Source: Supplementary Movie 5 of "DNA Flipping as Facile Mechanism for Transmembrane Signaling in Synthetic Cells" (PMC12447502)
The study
The authors make giant unilamellar vesicles (GUVs; cell-sized, cell-free lipid vesicles, mostly of the lipid DOPC), fill them with fluorescent single-stranded DNA reporter, add cholesterol-modified DNA outside, and image them by confocal microscopy. They test how lipid composition, DNA design and additives such as glycerol affect the behaviour of the DNA and the membrane.

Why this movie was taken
It belongs to the tests of glycerol and membrane dynamics. Glycerol at 1% v/v was added to the GUV solution. There are no living cells. One image panel sits on the right of a static text slide; GUV interiors appear cyan on black. The dye is not stated for this movie; it is probably the encapsulated labelled DNA reporter. The lipid is probably DOPC, and whether cholesterol-modified DNA is present is not stated. The printed clock runs from 00m00s to 00m27s. Scale bar 10 µm.

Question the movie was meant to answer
How do GUVs behave, individually and towards their neighbours, over time in the presence of glycerol?

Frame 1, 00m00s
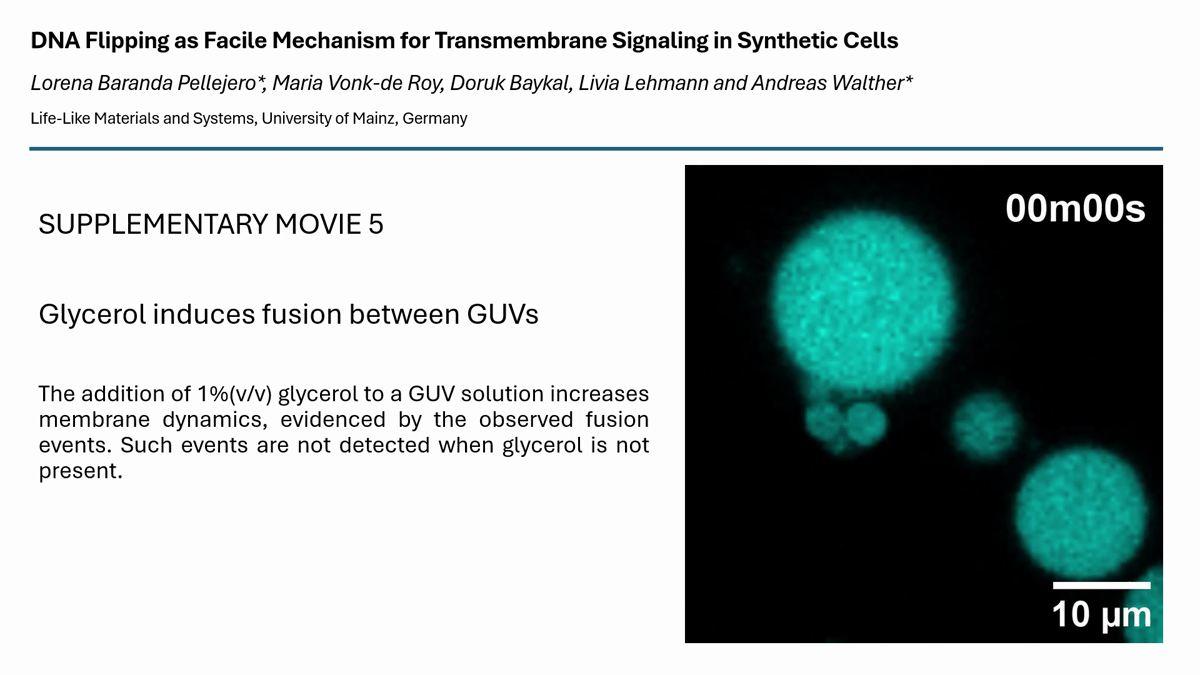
These giant vesicles are cell-free compartments: a single fluid lipid bilayer, probably mostly DOPC, encloses an aqueous lumen whose fluorescence is probably the encapsulated DNA reporter. The membrane itself is not visibly labelled, so the lumens show where the compartments are. A charged polymer like DNA hardly crosses an intact bilayer, and neighbouring vesicles normally stay separate because hydration repulsion and the cost of bending and breaking lipid packing oppose merger. Vesicles can therefore touch, or even adhere, without fusing. Glycerol at 1% v/v may alter headgroup hydration, lipid packing and, transiently, osmotic balance; the experiment asks whether this makes membranes dynamic enough to remodel or join. Full fusion would mix two lumens and combine their membranes into one vesicle.

At the start the compartments are sealed and distinct. The largest, about 18 µm across, and a neighbour of about 13 µm are round and evenly filled against a dark exterior, so neither is leaking detectably. In the authors' other movies, cholesterol-DNA that has flipped inside gathers the reporter into a bright rim; no such rim is seen here. Another vesicle, cut off by the field's edge, lies close to the 13 µm one. Beneath the largest, two vesicles of about 4 µm sit almost touching, with fainter, out-of-focus material linking them toward it, perhaps further small vesicles. This cluster is the likeliest contact site, though one optical section cannot show whether the membranes are joined. The lone vesicle, about 6 µm across in this section, looks dimmer and blurred, probably because it is sectioned off its equator.

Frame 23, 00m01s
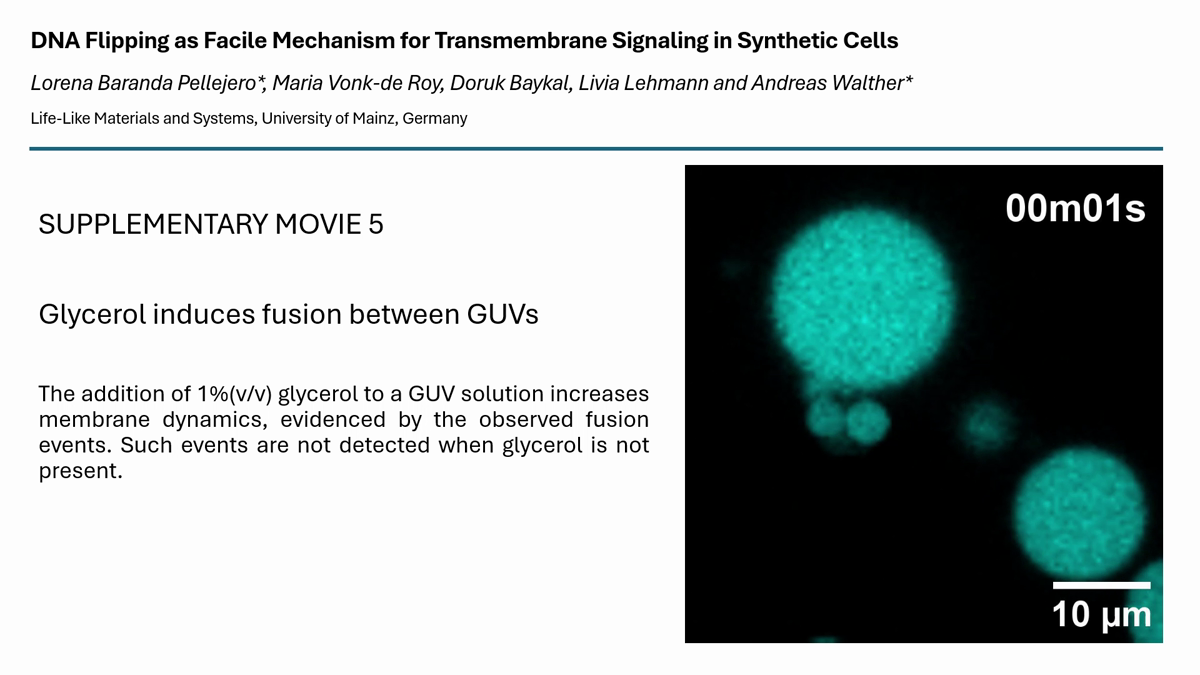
No vesicle fuses in this first second. The two small vesicles beneath the largest keep separate, rounded lumens with a darker line between them, and the largest and its 13 µm neighbour hold their size and brightness. Their bilayers therefore still retain the probable DNA reporter, and contact has not yet become shared content.

The lone vesicle alone changes clearly: its lumen abruptly dims by about a quarter, and its cross-section contracts from about 6 to 4 µm and blurs. It probably shifted in height relative to the optical section, through flow or a slight focus change. A sphere cut near its cap loses area steeply, whereas vesicles cut near the equator barely change; a sliver of another vesicle entering at the field's bottom edge fits such a shift. Leakage through a pore would more simply dim the lumen at constant outline, but rupture cannot be strictly excluded. The earlier 6 µm is thus only a section width, and the vesicle's true diameter may be larger.

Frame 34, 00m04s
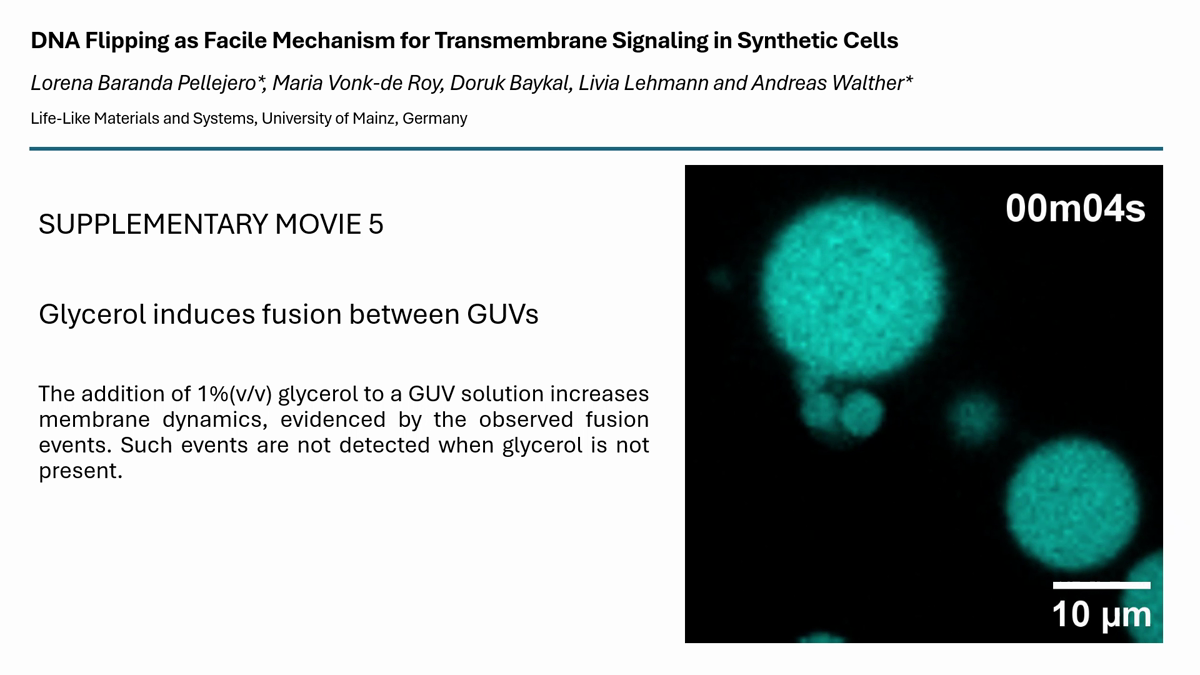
No membrane merges in these three seconds: the vesicles drift together, carried about 1.5 µm by bulk flow or stage movement, while their bilayers stay closed. The largest vesicle and its 13 µm neighbour remain round with undiminished lumens, so at this stage glycerol has neither made them leak detectably nor visibly deformed them.

The two small vesicles beneath the largest travel with it and keep the dark line between their lumens. They may be adhering, but because distant vesicles drift similarly, shared movement is weak evidence of attachment. A faint curved rim persists around the lower side of the pair, possibly another vesicle mostly outside the optical section.

The lone vesicle persists as a dim, blurred patch, which makes rupture less likely: short DNA released into water would disperse from a patch this size within about a second. An intact vesicle lying largely above or below the section fits better.

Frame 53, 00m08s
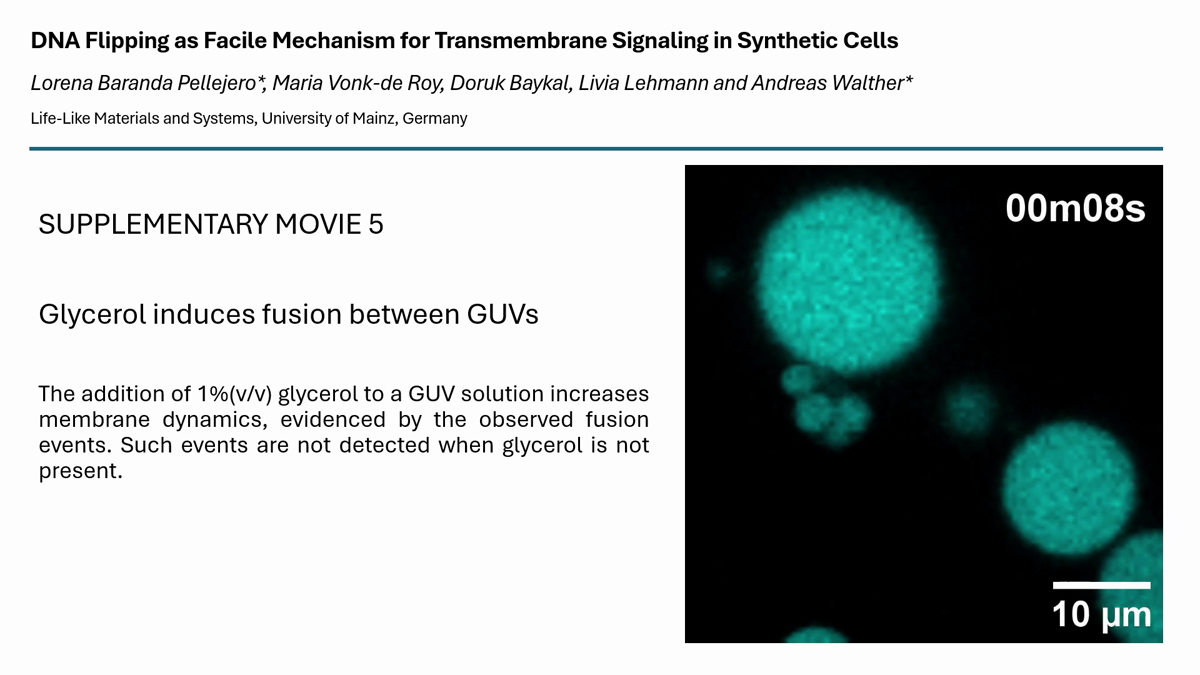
The 13 µm vesicle and its neighbour at the field's edge meet and then part without fusing. At 00m05s to 00m06s no dark gap remains between them and their outlines even overlap slightly, as two spheres at different heights would within a thick optical section. By 00m08s a gap of about 1 µm has opened, and each keeps its own size and brightness. Thin water layers and the bending cost of a fusion stalk probably kept the bilayers apart, so with glycerol present a brief close contact was not enough.

The small vesicles beneath the largest prove to be a cluster of at least four closely packed compartments. The faint material between the pair and the largest vesicle resolves into a separate round lumen about 3 µm across, and the curved rim below the pair sharpens into another small lobe. They probably tilted or rose into the optical section, as did a small vesicle brightening on the far side of the largest, so their appearance is not evidence of budding or division. Dim seams still divide the cluster, although the pair's right-hand member now looks smaller and less round.

The lone vesicle nearly vanishes, then returns, so it moved through the focal plane and did not rupture.

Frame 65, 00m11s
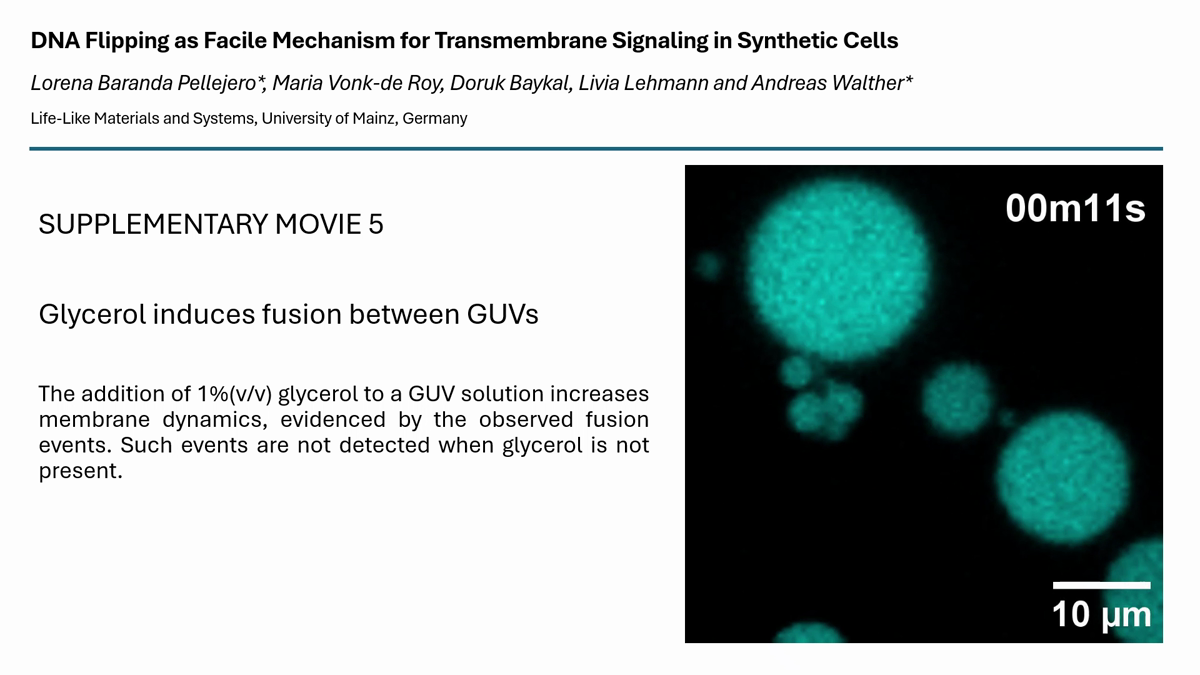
The lone vesicle proves to be a sealed compartment: it returns to the optical section as a sharp, round lumen about 7 µm across, its signal rising steadily over roughly two seconds. Its bilayer therefore kept the probable DNA reporter throughout, which makes rupture very unlikely. A vesicle of about 1 to 2 µm comes into view between it and the 13 µm vesicle, probably also by moving into the section, since no bud or tether is seen.

The cluster beneath the largest vesicle remains lobed. The seam in the pair now looks incomplete, but open fusion between such small vesicles would normally relax toward a sphere quickly, so overlap or tilt is likelier; hemifusion, with shared outer leaflets but separate lumens, cannot be excluded.

The 13 µm vesicle moves away from the vesicle at the field's edge, widening their gap from about 1 to 3.5 µm, so their contact was not firm adhesion. About 3 µm also still separates it from the lone vesicle. Glycerol has produced no clear fusion here yet.

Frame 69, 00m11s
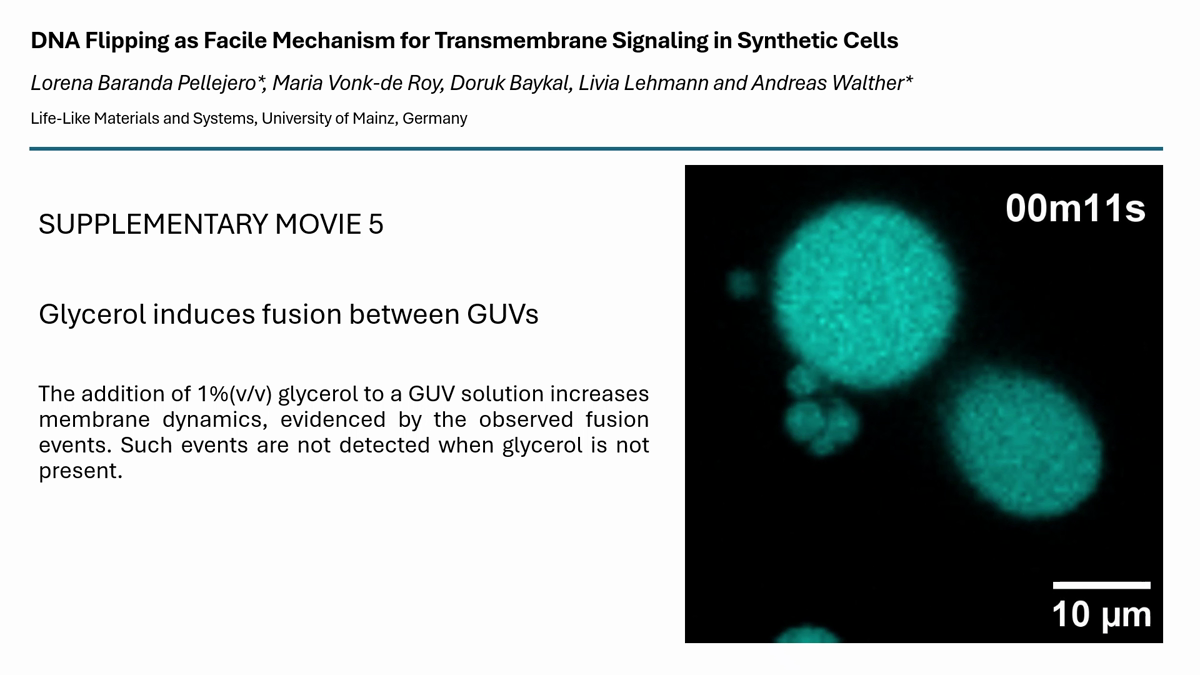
The lone 7 µm vesicle and its 13 µm neighbour have most likely fused. Where two lumens lay about 3 µm apart, one filled oval of roughly 17 by 13 µm is now centred midway along the span they occupied, elongated along the line joining them. With no internal seam, the bilayers seem to have joined and opened a pore, mixing the contents within about a second; no stalk, neck or hemifused stage is visible. As a spheroid the oval would hold about the pooled volume of the two. Two joined spheres carry more membrane than that volume needs, so the oval probably reflects slack bilayer not yet relaxed. The exterior stays dark, so no large leak is detected.

What closed the gap is not shown. The largest vesicle moved about 4 µm toward the site while the vesicle at the field's bottom edge stayed put, so a stage shift or uniform flow does not explain the approach; local flow, or a contact outside the section, could. The tiny vesicle between the partners has vanished too, and so has the 13 µm vesicle's neighbour at the side edge, about 12 µm across by its arc. Either may have joined or simply left view. In the cluster, the pair's seam is distinct again, supporting tilt or overlap over fusion. Glycerol's role still rests on the authors' glycerol-free comparison.

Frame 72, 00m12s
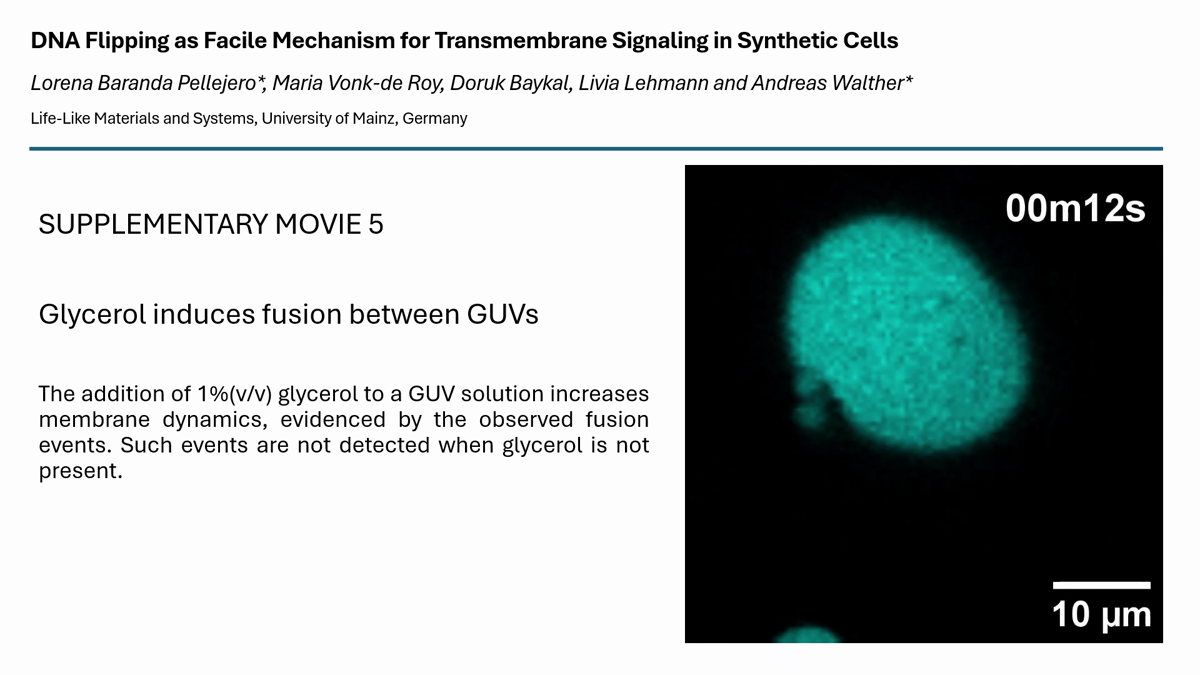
The oval product of the earlier merger has most likely fused with the largest vesicle, so a second round follows about a second after the first. Two closed lumens lay barely apart; now one compartment of roughly 26 by 21 µm, elongated along the line that joined them, fills their place with no seam. The fusion pore must have widened quickly; in other work membrane tension favours this late step (PMC7615193). No stalk or hemifused stage was caught. If its unseen depth equalled its width, the compartment would hold about 30% more than the three vesicles known to have entered it. It is therefore probably flattened in depth, or another vesicle, such as the one lost from the field's side edge, has joined too.

The lumen is brighter on the largest vesicle's side and dimmer on the oval's, with a smooth gradient between them, as expected for contents still mixing, since diffusion across this distance takes seconds. Brightness also tracks vesicle size in this section, so part of the gradient may be a difference in depth. The vesicle at the field's bottom edge has not moved, arguing against a stage shift.

Two small compartments of the cluster persist in a notch on the flank, showing that contact does not guarantee fusion. Their missing companions and the small vesicle on the far side of the largest may have been absorbed or left the section.

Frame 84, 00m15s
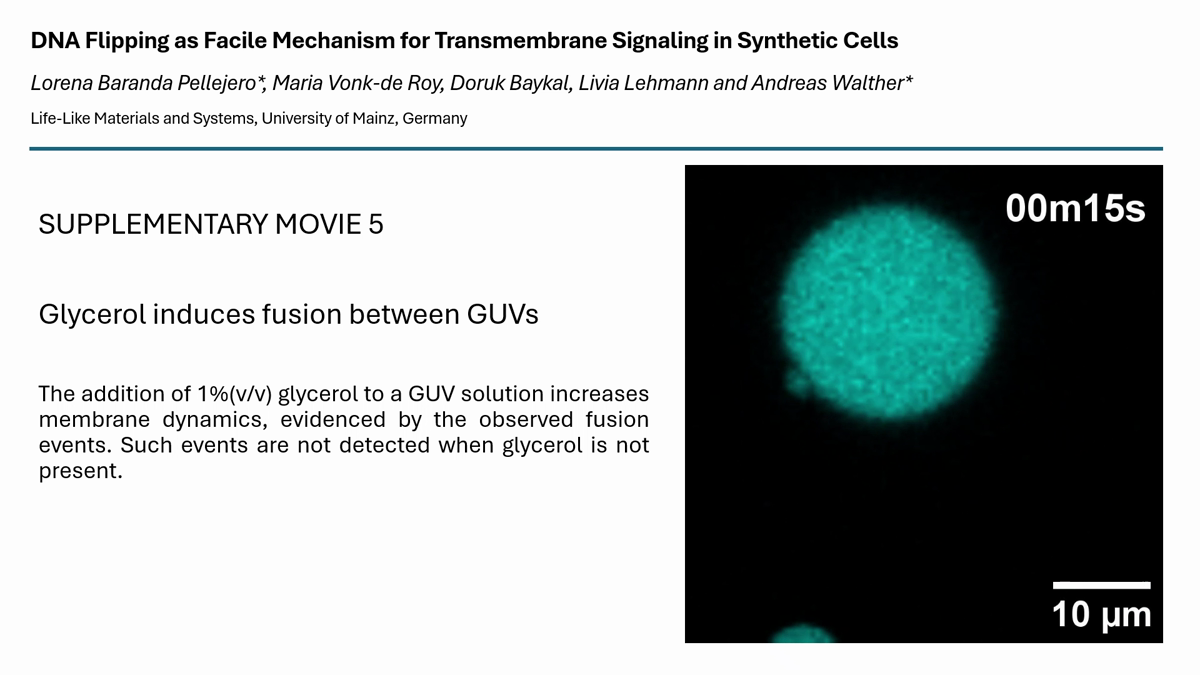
The fused vesicle relaxes to a sphere and then rests, completing the shape recovery that follows pore opening. Within about a second the elongated compartment becomes round, about 22 µm across, then barely changes. Its lumen has lost nearly all of its gradient, so diffusion and flow have probably finished mixing the contents. The three main starting vesicles, pooled, would fill a sphere of about 21 µm, so most of their volume was retained, and the dark exterior agrees. The product is slightly larger than that; adding the roughly 12 µm vesicle lost from the field's side edge would give about 22 µm, so it may be a fourth partner, though small errors in section width could also explain the difference.

The three main vesicles bring nearly 20% more bilayer than this sphere needs, and a fourth would add more. Because the membrane is unlabelled, the surplus could hide in folds, tubes or internal vesicles, or have been shed.

One small satellite stays against the flank behind a dim seam, probably adhering without fusing. Its partner has vanished, either absorbed or moved out of section.

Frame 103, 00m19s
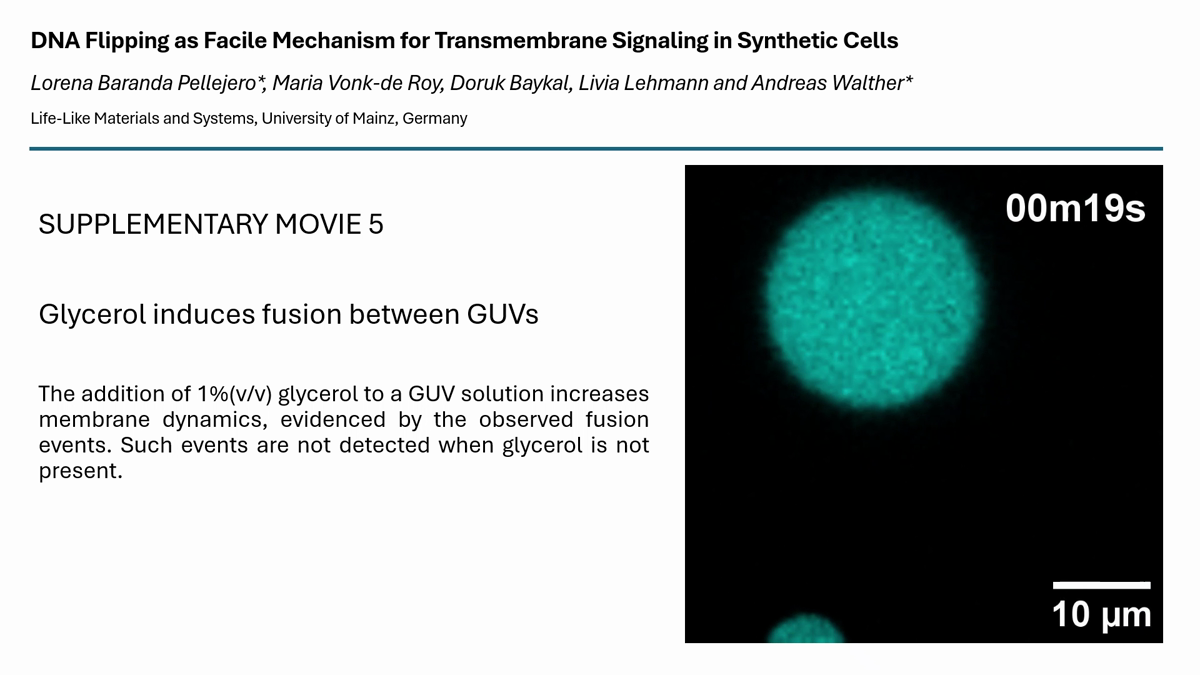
The fused vesicle now behaves as a stable, sealed compartment: over four seconds it stays round at about 22 µm with an evenly filled lumen and a dark exterior. The joined bilayer has therefore resealed well enough to hold the probable DNA reporter, and no later leak or division is seen.

The satellite on its flank shrinks to a trace within about a second and is gone by 00m17s. It may have fused, or it may have rolled around the curved surface out of the optical section. Size cannot decide between these, because a 2 to 3 µm vesicle would widen the large one by only about 0.01 µm. My reading that it adhered without fusing therefore holds only up to its disappearance.

The fused vesicle drifts about 2 µm, and the vesicle at the field's bottom edge shares part of that motion, so flow or stage movement probably contributes. About 22 µm still separates them. With no close contact, neither membrane can begin to merge, whatever glycerol does to the lipids.

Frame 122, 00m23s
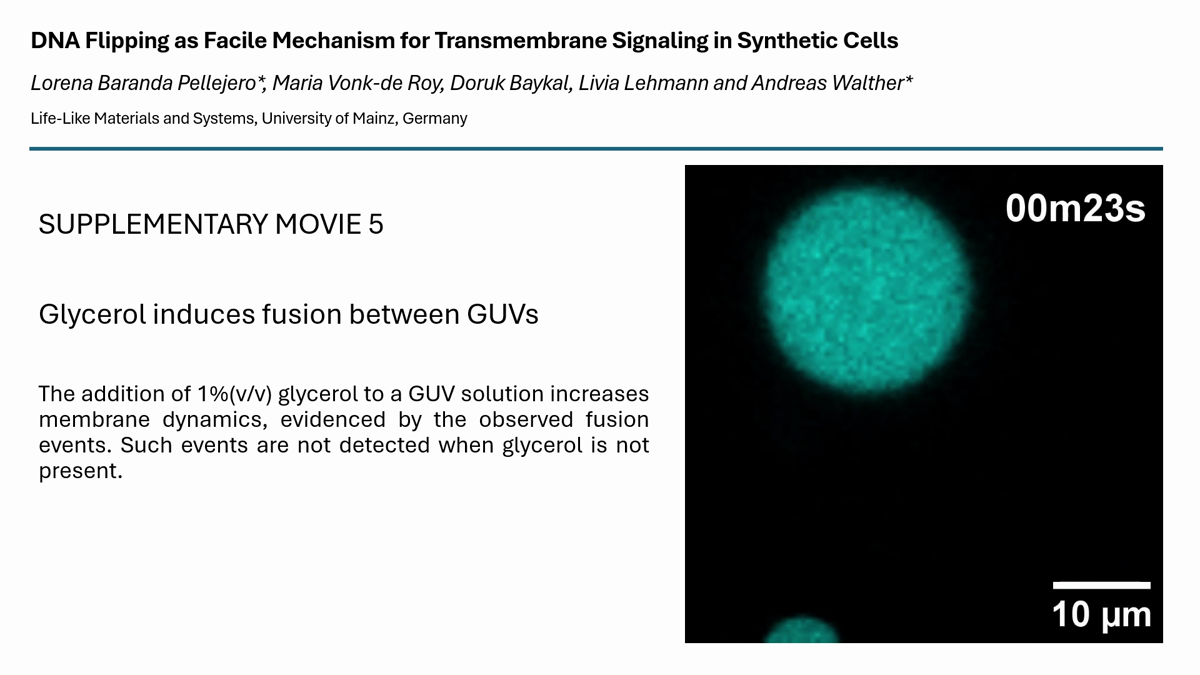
The fused vesicle remains one round, sealed compartment with no new fusion, division or detectable leak, but its cross-section narrows by about 5%, from roughly 22 to 21 µm, mostly over the last two seconds. It has most likely moved in depth: a section about 3 to 4 µm off the equator of an unchanged sphere would give this width. The vesicle at the field's bottom edge does not change in step with it, so a focus shift of the whole field finds no support, and the fused vesicle would have to be moving on its own.

True shrinkage by this amount would remove about 15% of the volume. If glycerol were drawing water out osmotically, the retained probable DNA reporter should become more concentrated, yet the lumen does not brighten. A brief pore could release solution at constant brightness, but the slack membrane expected after fusion makes a tension-driven pore less likely, and no plume appears outside.

The two vesicles now lie about 24 µm apart, still too far for their bilayers to interact.

